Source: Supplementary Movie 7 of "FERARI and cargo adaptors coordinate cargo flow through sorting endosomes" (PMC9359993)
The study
The authors film fluorescently tagged endosomes in intestinal cells of living C. elegans and in cultured mammalian cells, and test how the FERARI tethering complex and cargo adaptors affect contacts between vesicles and sorting endosomes.

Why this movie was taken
It is part of checking the identity of Rab5-labelled compartments, using a second early endosomal marker, the ESCRT-0 subunit Hrs (HGRS-1 in worms). It shows the intestine of an immobilised young adult; no knock-down is mentioned. From the strain list the markers are probably RFP-Rab5 (red) and GFP-Hrs (green), so yellow would mean overlap; the colours are not stated for this movie. Single panel, a small cropped region, one focal plane, Airyscan confocal. Worm movies were taken at about 0.5 to 1 s per frame; no clock or scale bar is visible in the frames supplied. The clip is repeated three times, so a sudden jump back is a restart; arrows added by the authors mark events of interest.

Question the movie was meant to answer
How are the Rab5 and Hrs signals arranged relative to each other, and how do the labelled structures behave over time?

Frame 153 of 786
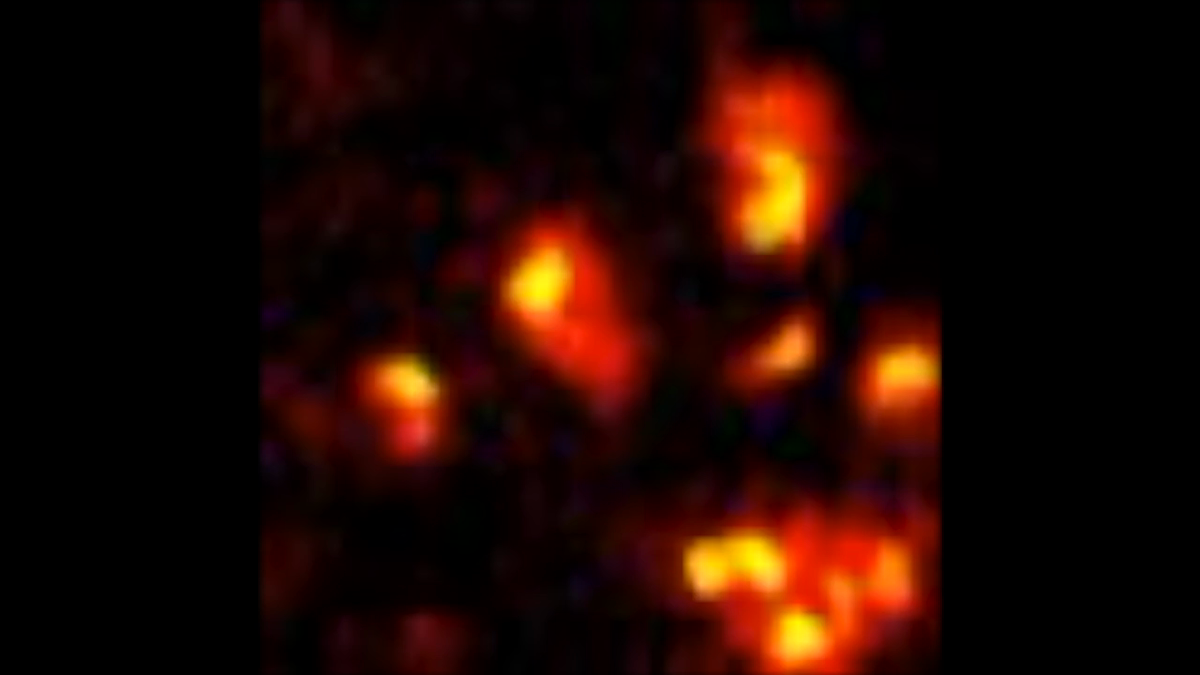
These intestinal cells take up material from their surface into vesicles that mature into sorting endosomes, where cargo is either returned to the plasma membrane or sent on for degradation. Rab5, one of the two markers named in the movie's title, is a small GTPase that in its GTP-bound form recruits fusion and tethering factors and the PI3-kinase Vps34. Hrs, the other named marker, is known from other work to bind the resulting PI3P and ubiquitinated cargo, collecting that cargo under flat clathrin patches before later ESCRT complexes package it into intralumenal vesicles. In other worm cells, Hrs occupies a degradative microdomain beside a recycling one on the same endosome (PMC9642905). If both proteins mark the same organelle, Hrs should sit on Rab5 membranes; the movie can show whether it covers them or occupies a domain, and whether that arrangement persists.

At this moment most bright Rab5 endosomes carry Hrs, but over only part of their area. The elongated endosome near the centre has Hrs concentrated at one end, while the rest is Rab5 with little Hrs; its large neighbour is similarly polarised. The crowded group holds several separate Hrs patches among Rab5-rich membrane, either one multi-domain endosome or several touching ones. The small compartment between them has a weaker Hrs share. This suggests early endosomes with a localised, probably degradative, subdomain, although one focal plane cannot exclude a separate Hrs vesicle docked against a Rab5 endosome.

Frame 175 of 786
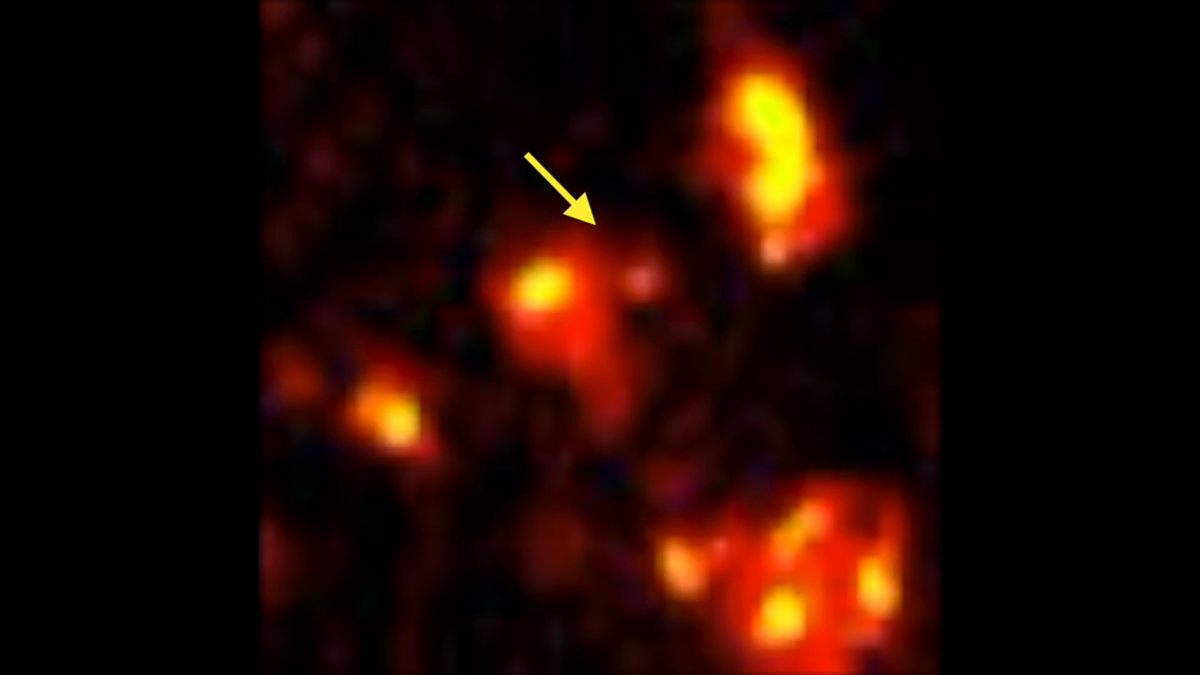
The central sorting endosome keeps Hrs confined to one end while its Rab5-rich remainder changes shape, drawing out into a tail on the opposite side. Persistence through this remodelling favours an Hrs domain on a Rab5 membrane over a chance overlap, though a stably docked vesicle remains possible.

The small compartment below the large neighbour probably supplies a vesicle to this endosome. It resolves into two Rab5-positive pieces while losing most of its Hrs; the piece nearer the central endosome shifts toward it and the other fades. A small Rab5 vesicle with only weak Hrs then lies beside the Rab5-rich flank, near the authors' arrow. A dim gap still separates them, so this is an approach at most, and the last jump is large enough that the vesicle's identity is inferred.

The large neighbour is less stably polarised than I first suggested: a second Hrs patch strengthened on its Rab5-rich part, and the two now form an elongated domain. Hrs recruitment, patch merging or rotation into focus could explain this. In the crowded group, Hrs patches stay discrete while shifting position amid Rab5 signal.

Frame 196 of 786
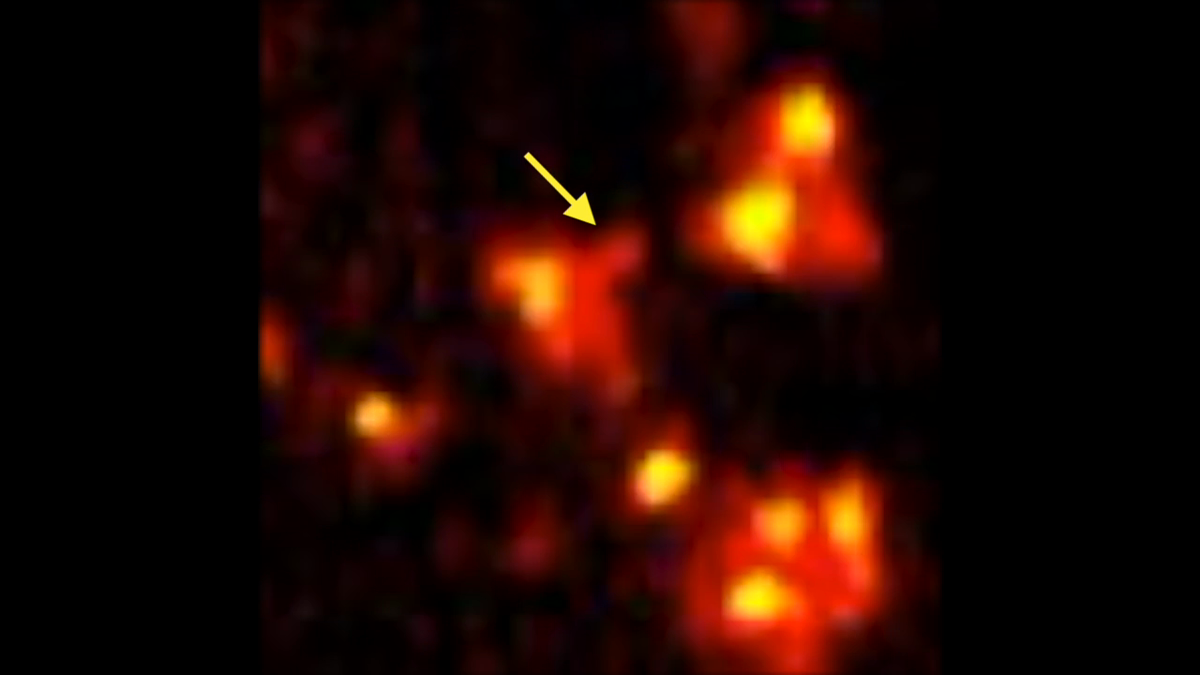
The central sorting endosome now appears joined to the small Rab5 vesicle: the dark gap closed early in the interval, and the vesicle became a low-Hrs projection from the endosome's flank that persists beside the authors' arrow. Contact occurs on Rab5-rich membrane away from the Hrs domain, consistent with Rab5-dependent tethering or transient fusion in a region separate from degradative sorting. Membrane continuity is not resolved, and a tubule emerging from the endosome could look similar. The opposite tail lengthens and retracts without visibly releasing a carrier.

In the large neighbour, the elongated Hrs domain thins in the middle and resolves into two patches with Rab5 signal between and beside them. Hrs domains may therefore divide or rearrange, though rotation or two docked endosomes remain possible.

A compact Hrs-rich compartment with a thin Rab5 fringe leaves the crowded group's edge and moves toward the central endosome without clearly joining it. Undocking or fission could explain this separation.

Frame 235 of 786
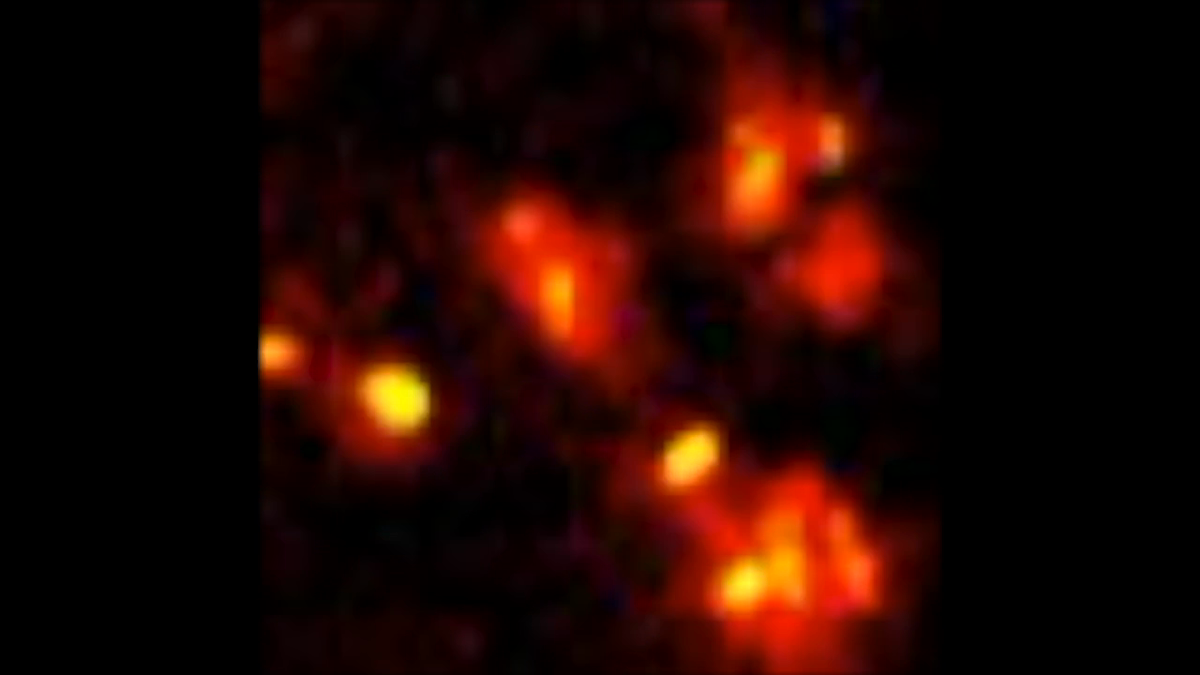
The central endosome absorbs the projection by the arrow, which broadens into a Rab5 lobe and then blends into the body. That favours fusion over simple docking, but the joining may not be lasting: a dim, low-Hrs Rab5 strand and spot later lie beside the same flank, partly separated from it for a few acquired images, before the outline smooths again. Kiss-and-run release, a retracting tubule or an unrelated vesicle could each explain them. Meanwhile its Hrs patch stretched, weakened and now lies mid-body, so Hrs is not fixed at one end as I first described.

The large neighbour's Rab5-rich, low-Hrs lobe parts from the Hrs-bearing body. It rounded up behind a narrowed waist early in the interval, broadened back against the body, and only then drew away behind a dimmer gap. This could be fission that segregates Hrs-poor membrane, perhaps for recycling, or the parting of two docked endosomes. The body's two Hrs patches joined into one band, which later broke up and dimmed. Repeated joining and splitting suggests mobile Hrs assemblies, although rotation could mimic it.

The compact Hrs-rich compartment returned toward the crowded group, with faint Rab5 signal between them, so its earlier departure was not lasting. The small compartment at the far side faded and then brightened in both markers, probably through focus changes.

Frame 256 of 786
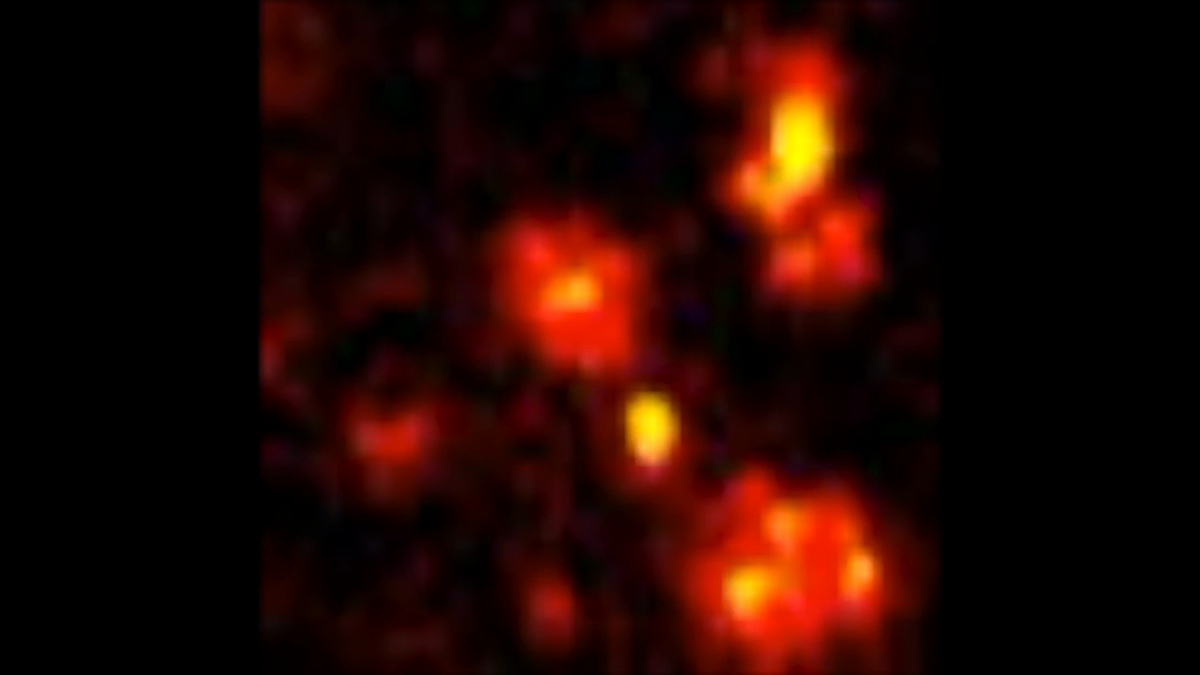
The large neighbour gathers its Hrs into one strong domain. A small side compartment carrying some Hrs first joins the main body, and the Hrs signal then bends toward it and compacts. Rejoining followed by coalescence of Hrs assemblies would fit, perhaps concentrating cargo for degradation, although rotation could contribute. The Rab5-rich lobe stays apart for most of the interval, carries weak Hrs along its edge over several acquired images, then touches the Hrs-bearing endosome again. Its separation therefore looks less like a completed recycling fission than I suggested; repeated docking fits as well.

The compact Hrs-rich compartment lingers against the crowded group, then leaves late toward the central endosome, still short of contact. This second excursion suggests reversible tethering. The central endosome rounds up while its Hrs patch fades and partly recovers, remaining surrounded by Rab5.

The far-side compartment abruptly loses its bright Hrs, leaving dim Rab5 signal. Hrs release is possible, but so is movement out of focus.

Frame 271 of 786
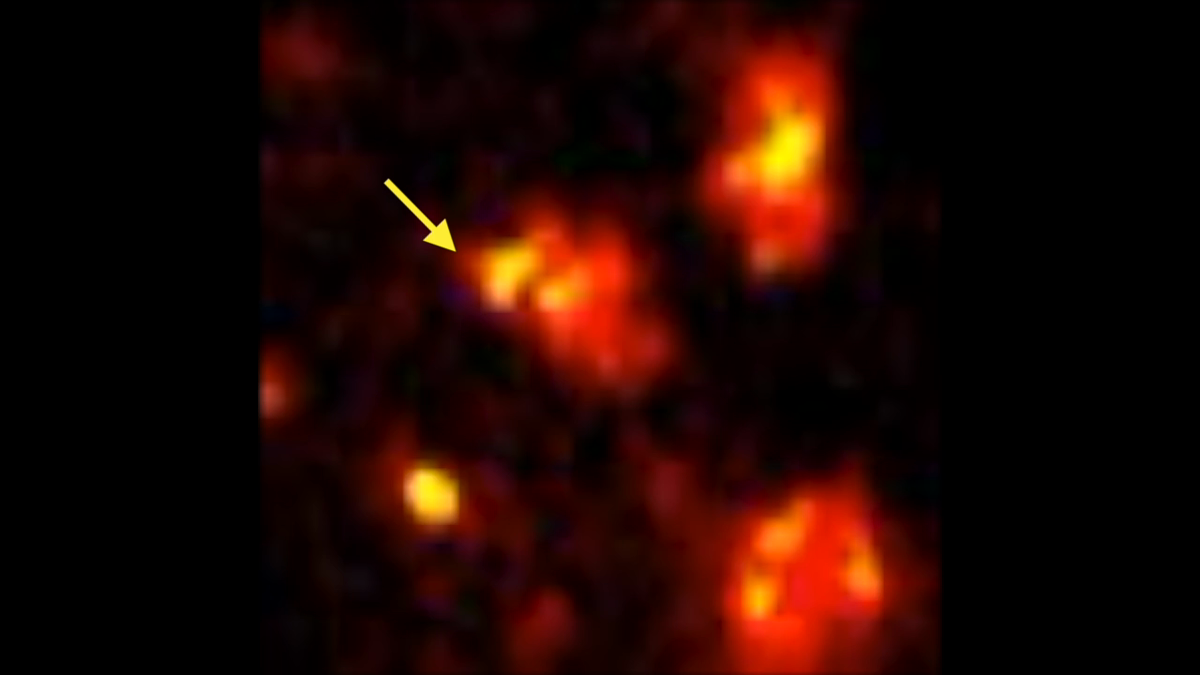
The central endosome takes up the compact Hrs-rich compartment, completing the approach it had twice stopped short of. The carrier stretches against the endosome's lower flank, with a faint Rab5 strand trailing toward the crowded group. Its bright Hrs then sits at the endosome's edge and merges with the resident patch into one band. This looks like transfer between sorting endosomes ending in fusion, though tight docking could also overlay the signals.

The band soon resolves into two Hrs domains, one still mid-body and the other, now stronger, at the side by the arrow. Hrs assemblies probably move within Rab5 membrane and split again, perhaps before a piece leaves; the outer domain has not detached, and rotation or a rolling docked carrier remains possible.

The large neighbour's Rab5-rich lobe rejoins its Hrs-bearing body, further weakening the fission reading. The far-side compartment brightens again in Hrs, so its earlier loss was probably a focus change, although renewed recruitment is possible.

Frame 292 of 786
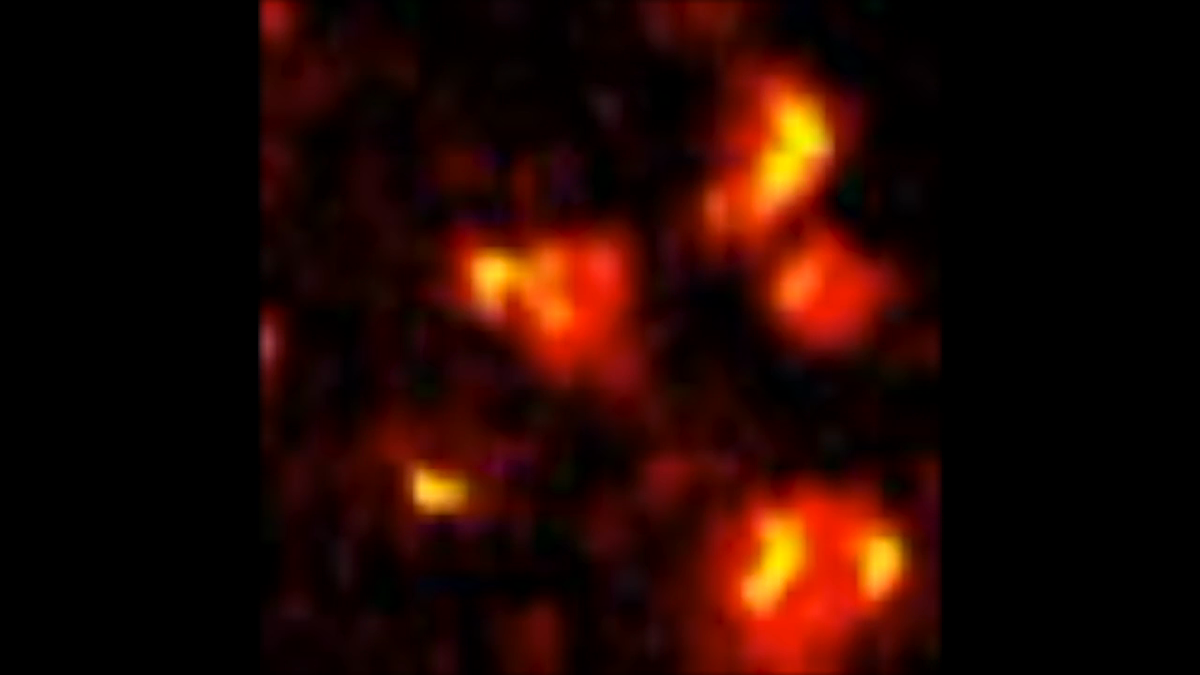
The central endosome partly lets go of its outer Hrs domain and then recaptures it. By the arrow, this domain rounds into a compact compartment with only a thin Rab5 fringe. A clear gap in Rab5 lasts about one acquired image; after that Rab5 signal bridges the two, while their Hrs stays separate for several images until a band of Hrs links them again. Such contact fits reversible tethering or kiss-and-run fusion better than the completed fusion I favoured earlier, and a connection may never have been lost.

The large neighbour parts from its Rab5-rich lobe again, keeping most of the Hrs. The lobe's tip, already weakly marked by Hrs, narrows into a small Hrs-bearing bead and then takes it back, resembling incomplete budding or a docked vesicle. The departing lobe therefore carries a weak Hrs patch rather than being Hrs-free. Given the earlier rejoining, this may be transient undocking.

The crowded group's Hrs resolves into two stronger domains on opposite sides of Rab5-rich membrane, perhaps through coalescence or rotation.

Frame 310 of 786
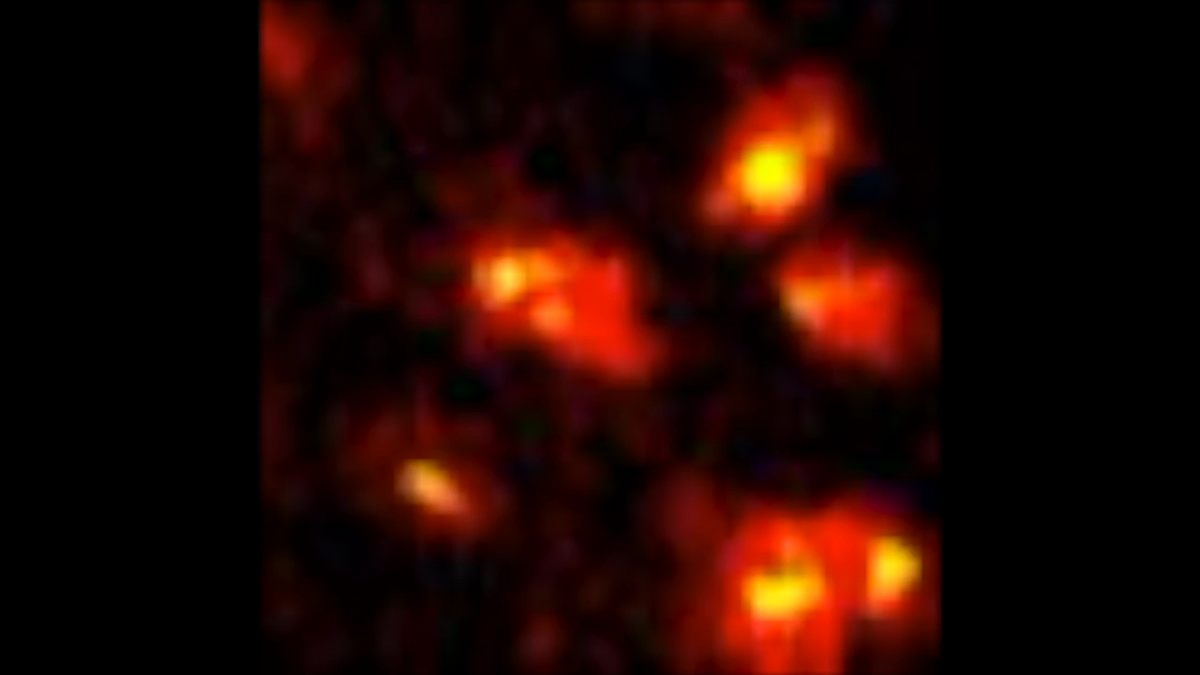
The large neighbour repeats its cycle of Hrs spreading and gathering. Its Hrs first breaks into a strong patch at the far end, a weaker middle patch and an arm extending toward the central endosome. The far-end patch moves inward as the arm draws back, and they merge into an oblique band, which compacts into one round domain bordered by Rab5. A faint Hrs remnant stays at the far end. This recurrence strengthens the idea that Hrs assemblies coalesce, perhaps gathering ubiquitinated cargo, though rotation of the endosome could still contribute.

Its Rab5-rich lobe stays separate until the very end, but Hrs there shifts from one patch to two, then to one edge and the other, so this membrane is not a stable Hrs-free recycling domain.

The central endosome briefly narrows behind its outer Hrs domain, then draws it back in. That domain dims and lies within broader Rab5 signal, making renewed fusion more plausible than loose docking, without proving continuity. The crowded group keeps its two opposed Hrs domains.

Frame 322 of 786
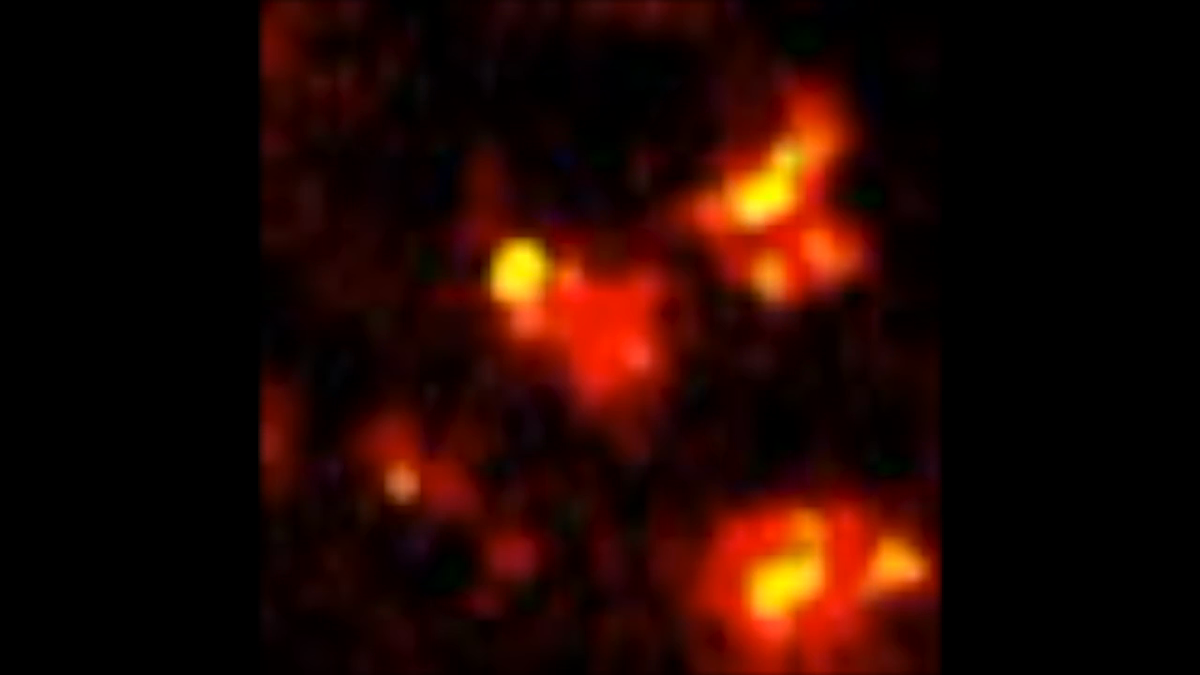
The central endosome sorts its Hrs and Rab5 to opposite ends again. Its dim Hrs gives way abruptly to one bright, round domain at the outer edge, with only a faint inner trace, while the body becomes a broad Rab5 region with little Hrs. The endosome's total Hrs returns to about its level shortly before the dimming, so a focus change together with rearrangement of existing Hrs is likelier than new recruitment. The junction then narrows, leaving small, weak Hrs patches near it, but the domain does not detach. Its earlier dimming therefore did not mark lasting dispersal after fusion, and a docked Hrs-rich compartment remains possible.

The large neighbour recaptures its Rab5-rich lobe: Rab5 signal quickly bridges the dark gap and then broadens, again favouring reversible contact over completed fission. The lobe's Hrs first strengthens, then resolves into two patches, while the main body's round Hrs domain stretches along the endosome. The two Hrs pools stay separated by Rab5-rich membrane, so renewed contact does not mix them at once; if the membranes fused, the Hrs domains kept their identity.

